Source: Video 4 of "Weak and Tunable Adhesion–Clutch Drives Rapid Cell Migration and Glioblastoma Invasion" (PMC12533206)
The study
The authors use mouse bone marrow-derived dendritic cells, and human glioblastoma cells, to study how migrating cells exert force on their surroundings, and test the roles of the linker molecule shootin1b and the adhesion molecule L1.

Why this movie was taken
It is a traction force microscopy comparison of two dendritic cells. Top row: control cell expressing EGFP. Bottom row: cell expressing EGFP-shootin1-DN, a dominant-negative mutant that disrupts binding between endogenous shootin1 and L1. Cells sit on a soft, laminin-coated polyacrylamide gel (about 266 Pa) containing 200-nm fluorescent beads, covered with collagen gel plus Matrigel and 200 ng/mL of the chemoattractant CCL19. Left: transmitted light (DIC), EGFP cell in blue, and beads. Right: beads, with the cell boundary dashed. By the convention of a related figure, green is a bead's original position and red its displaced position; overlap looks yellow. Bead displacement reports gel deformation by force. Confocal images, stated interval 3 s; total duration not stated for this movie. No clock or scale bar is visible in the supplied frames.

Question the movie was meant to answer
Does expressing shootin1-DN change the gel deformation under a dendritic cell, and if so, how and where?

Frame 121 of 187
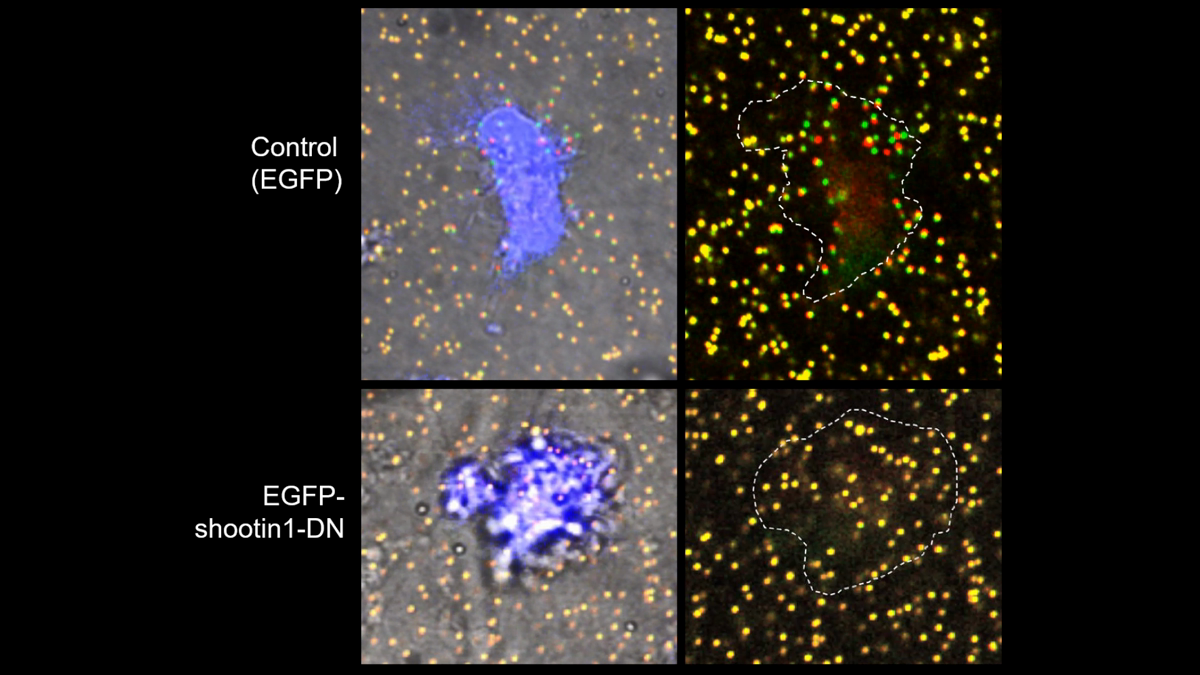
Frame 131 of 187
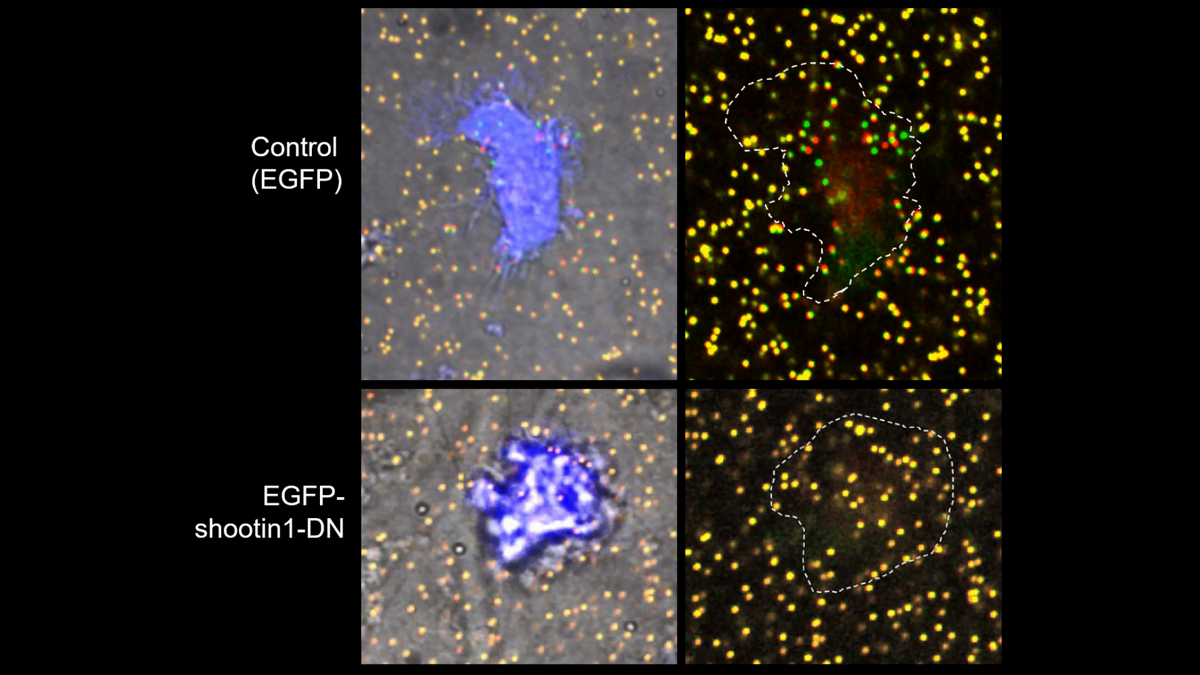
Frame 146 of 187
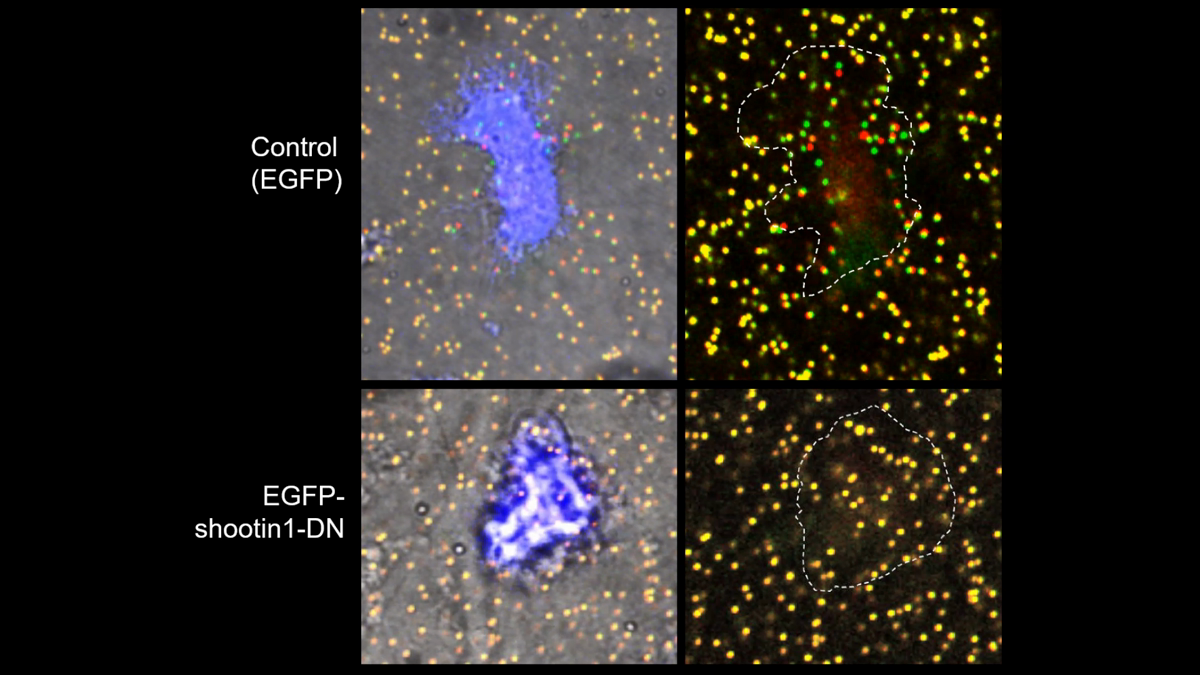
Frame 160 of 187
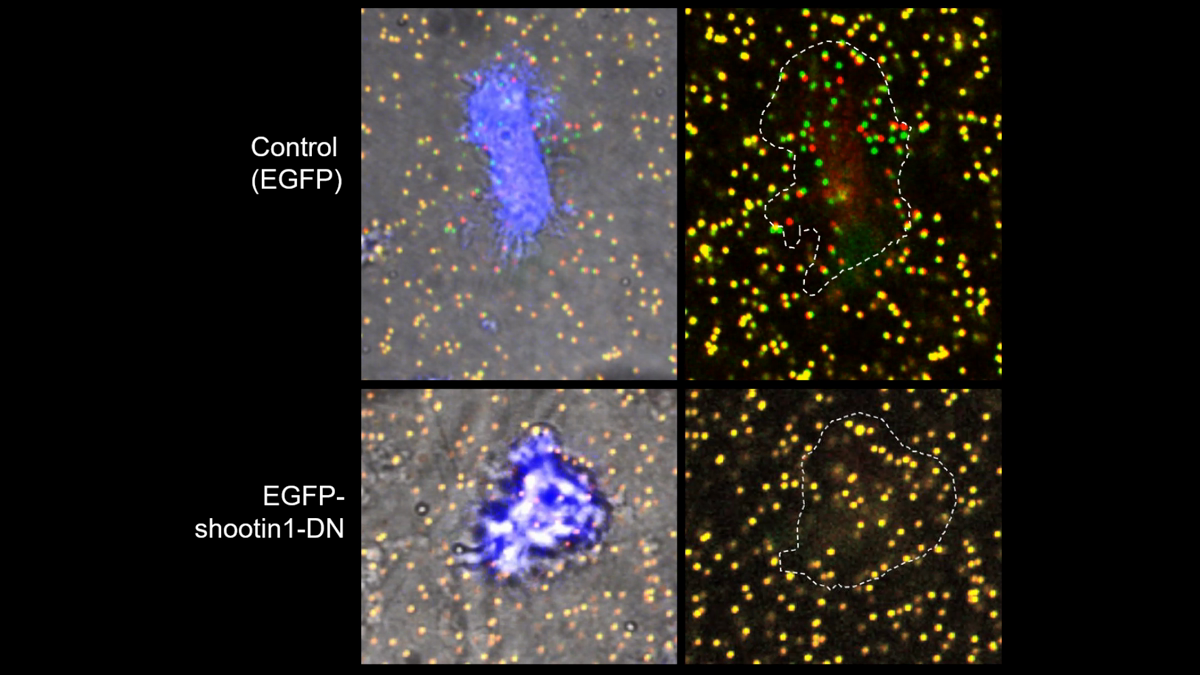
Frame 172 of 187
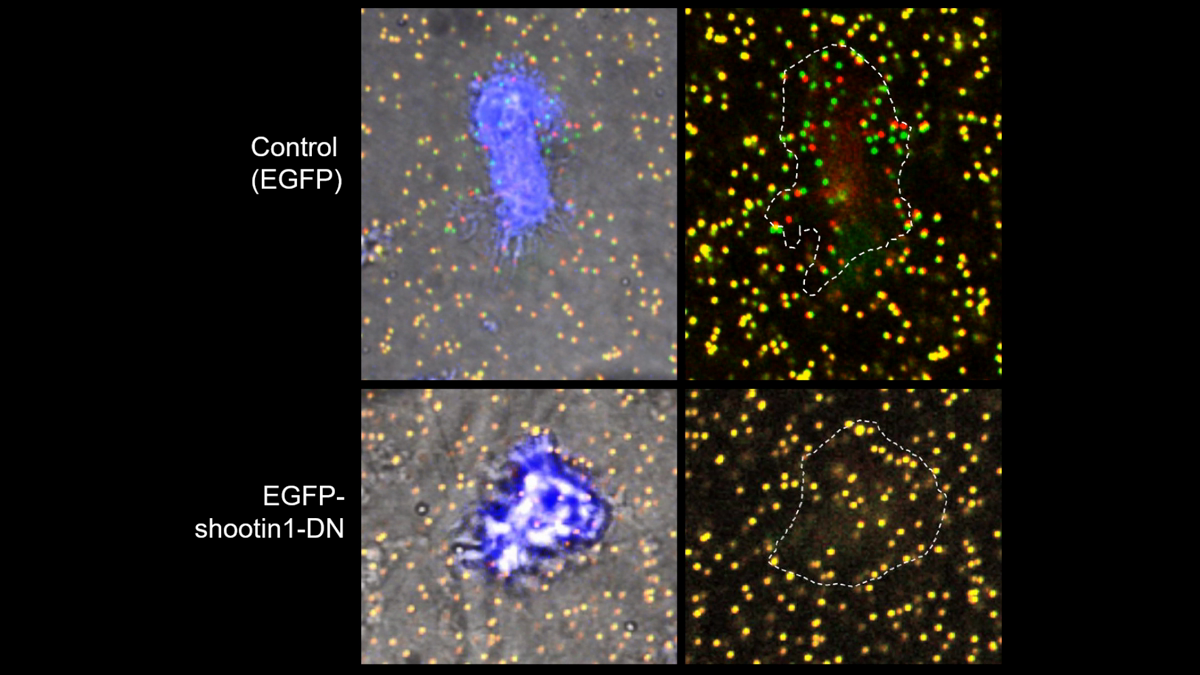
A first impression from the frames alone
Outward bead shifts on vacated ground reveal traction already present at the start. Seen: as the rear withdraws, several beads beside its former site separate from their reference positions although no broad protrusion covers them; earlier close-up reading placed them slightly outward. The original-position haze remains in the shape of the starting cell, so the reference was probably recorded under load. Inference: the shift is elastic recoil from a rear pull, so the departing cell supplies part of its own zero-force reference.

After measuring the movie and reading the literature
Gel springs back where a cell leaves
In two of two moving immune cells measured, the soft gel spread outward where the cell body left, which suggests that the picture used as the zero-force reference was taken while the cell was already deforming the gel.

The test that would prove this, a bead image without the cell, does not exist in these files, and vertical motion was not recorded. What follows supports recoil in two cells but does not establish its cause.

A cell that pulls gel inward while the reference picture is taken should leave gel that appears pushed outward when it goes. The displayed reference in this movie is the starting frame: green beads never move, red and green agree within 0.92 px for all 205 beads at the start, and green keeps the starting cell's haze.

Behind the control cell, outward shift at 60-80 px grows from 0.21 px at frame 47 to 1.45 px at 172, and lateral stretch of the strip behind it from 0.0043 to 0.0281. Choosing sites only by loss of cell haze, expansion is at the 99th percentile of the field here and the 98th in Video 3 WT; gel contracts where haze arrives, at the 1st percentile in both. That is 2 of 2 vacating cells. The one DN cell hardly moves and is a weak control; its small haze loss also went with slight expansion.

Some measurements qualify this. Some shift precedes departure, the early expansion is uneven, the closest beads also move towards the cell, and the peak lies near the remaining rear. In Video 3 the authors' reference is an image other than the first displayed frame, and strong initial contraction is not seen against it.

The finding named a refuting test: front traction alone reproducing the shifts. It does not. For 32 rear beads outside both outlines, error is 2.58 with a uniform shift, 2.63 with front forces, 1.58 with the current outline and 0.80 with the starting outline added. But one shifted copy of that outline does as well (0.78). For 10 rear beads inside it, the true position is better (0.95 against 1.64 or more). Thus extra outward force behind the cell is needed, while its exact place is only partly resolved. Release of inward traction is my choice, at about 70%; release of downward load and pulling by rear fibres remain.

The source reports trailing centripetal forces, and its traction Methods describe no relaxed image in the passage read. Fig. S3, which shows this cell, could only be read as a legend. Residual stress in a late reference is already known, so this is a new case of a known kind. That steady traction of a stationary DN cell could be hidden is inference. It does not overturn the shootin1 result.

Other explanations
(a) Far field of current front traction alone: about 3%. It predicts rear beads no better than a uniform shift (2.63 against 2.58, 32 beads; also checks at frames 121, 146, 172).
(b) Release of a downward push by the cell body rather than an in-plane pull: about 15%. Expansion follows the body haze, which fits this too; only in-plane motion is seen, so it is untested. The reference would still be loaded.
(c) New outward pulling by thin rear fibres or by the remaining rear: about 10%. Fibres remain near the rear, peak expansion is near the current rear, and shifted force areas fit outside beads as well.
(d) Drift, swelling or magnification: about 2%. Green is fixed, edge-bead expansion at most about 0.004 per axis, and expansion is local to haze loss in two fields.
(e) Slow viscoelastic gel recovery: not tested.

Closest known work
Nearest opened: PMC13335583 (passages). It states that the first measured displacements may carry residual stress when imaging starts after adhesion, and that stress-free work flows take the reference after cell removal. Same principle; it is a viscoelastic method paper, and the passages read show no recoil behind a dendritic cell.
PMC12533206 (source, opened): same cells; reports trailing centripetal force, not recoil or reference load.
PMC6080949 (opened, passages): growth-cone study with the same 'original positions' wording; no relaxed image in the passages returned.
PMC10719052 (opened, passages): confines forces to the current cell region; vacated ground not discussed in passages read.
PMC5056408 (abstract only): names cell removal and substrate relaxation as the usual step.
The source's ref 42 (dendritic cells on microposts) was not found.
Left as new: only the demonstration, in 2 dendritic cells, that vacated ground expands against the displayed reference.

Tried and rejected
Rejected as sufficient: drift, uniform expansion, moving reference, front-only traction. Not rejected: vertical unloading, rear fibres. The stronger claim that the force model singles out the starting footprint was tested with shifted copies and dropped for beads outside it.
Against the reading in Video 3: its reference is not the first displayed frame (45 of 402 beads already over 1.5 px away), and at its first frame the two hand-picked sites read -0.017 and +0.002 against that reference, so strong initial contraction is not visible there; late expansion is 0.021 at one site and 0.053 at the other. Video 3 centres in a check were picked after seeing the map, so a check chose sites by haze alone. The first tracker jumped for crowded beads under the front; outliers were excluded later, and front values are less reliable. Pixels were not converted to micrometres or pascals.

